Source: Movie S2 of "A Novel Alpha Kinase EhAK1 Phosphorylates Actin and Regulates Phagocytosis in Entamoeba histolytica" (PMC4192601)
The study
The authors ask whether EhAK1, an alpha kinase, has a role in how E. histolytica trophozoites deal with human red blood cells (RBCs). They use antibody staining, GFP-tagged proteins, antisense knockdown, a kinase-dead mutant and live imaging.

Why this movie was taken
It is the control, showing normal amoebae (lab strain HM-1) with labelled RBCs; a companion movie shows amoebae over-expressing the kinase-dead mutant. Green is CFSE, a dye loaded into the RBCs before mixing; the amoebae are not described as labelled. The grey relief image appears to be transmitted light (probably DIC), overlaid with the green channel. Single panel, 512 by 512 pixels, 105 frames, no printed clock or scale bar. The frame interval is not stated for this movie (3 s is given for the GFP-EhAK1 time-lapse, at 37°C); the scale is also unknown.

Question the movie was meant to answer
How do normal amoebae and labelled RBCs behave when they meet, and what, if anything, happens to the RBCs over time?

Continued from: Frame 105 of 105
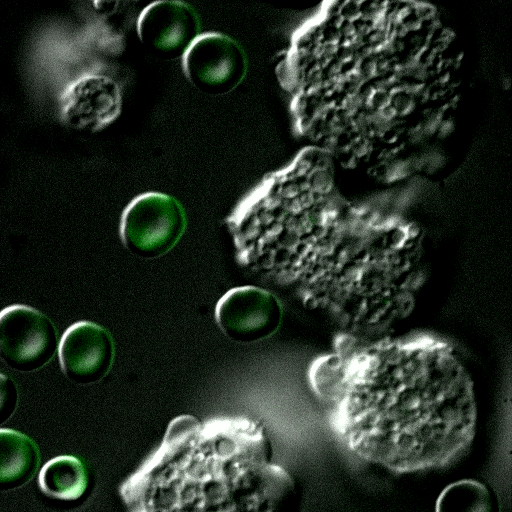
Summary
E. histolytica trophozoites crawl by what looks like pressure-driven blebbing: clear cytoplasm bursts out, then vacuoles and granules fill the lobe. They also grip red cells they touch, and their moving cortex loads the soft red-cell membrane. From other work, calcium-binding proteins and kinases guide actin at such contacts, and a whole uptake took about 3 min in one study (PMC3531509).

Two red cells held between the central amoebae bend and pucker from frames 3 to 7. One leaves focus by frame 27 but probably reappears beside the other by frames 32 to 34. The pleated pair, or one folded cell, is drawn into a spindle by frame 39 and is taut again at frames 52 to 57. The upper amoeba then overruns it, and nearly all its CFSE is gone from view by frame 67. The lower amoeba spreads a lobe over another CFSE-bearing body at frames 39 to 45. A bright patch shows inside it from frame 49, and a round CFSE-bearing body is seen there from frame 76 to 102, when the focal plane suits. A further red cell, teardrop-shaped from frame 76, is reduced to blurred knobs by frame 84. Free red cells remain intact at frame 105. The frame interval is not stated; at 3 s, the movie would last about five minutes.

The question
Partly answered. Normal amoebae hold red cells, stretch and fold them (frames 7, 32 to 57), and overrun at least one (frames 62 to 67), while free cells stay discoid and CFSE-loaded; any loss is therefore local to contact. The CFSE-bearing body in the lower amoeba (frames 76 to 102) makes ingestion probable. It is about 0.6 of a free red cell's width and shares a plane with sharp vacuoles. Its changes of size and its disappearance follow focus, so digestion is not shown. No cup closure or detached bite is resolved, and prey trapped above or below an amoeba remains possible. In the kinase-dead companion movie, a labelled red cell sits part-way into one amoeba's edge from frame 40 to 152 without being taken in, consistent with published evidence that kinase activity is needed for cups to become phagosomes (PMC4703981). One movie of each does not measure that difference.

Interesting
Two amoebae share red-cell material whose pleats converge on a small patch (frames 32 to 57). Adhesion may be concentrated there, letting cortical retraction stretch prey before uptake. I am confident of the grip and deformation, less so of the mechanism. Labelled lectin and actin, with lectin blockade or myosin inhibition, would test it.

Refractile beads, at least one CFSE-bearing, sit at the gripped neck on and off from about frame 33 to 57. At frames 63 to 65 a labelled bead stays by the lower amoeba, on a strand from the prey being overrun by the upper one. Nibbling, or tearing of shared prey, could explain this; confidence is low, since no bead was seen to enter. The later internal body may instead be the CFSE-bearing body overrun at frames 39 to 45. Fast three-dimensional imaging with separate membrane and cytosol dyes would distinguish them.

New blebs often appear as older lobes stall or refill, including beside held prey. Motility and uptake may draw on the same cortex and pressure. The alternation is clear, the coupling speculative. Imaging cortical actin while comparing bleb rates with and without bound red cells would test it.

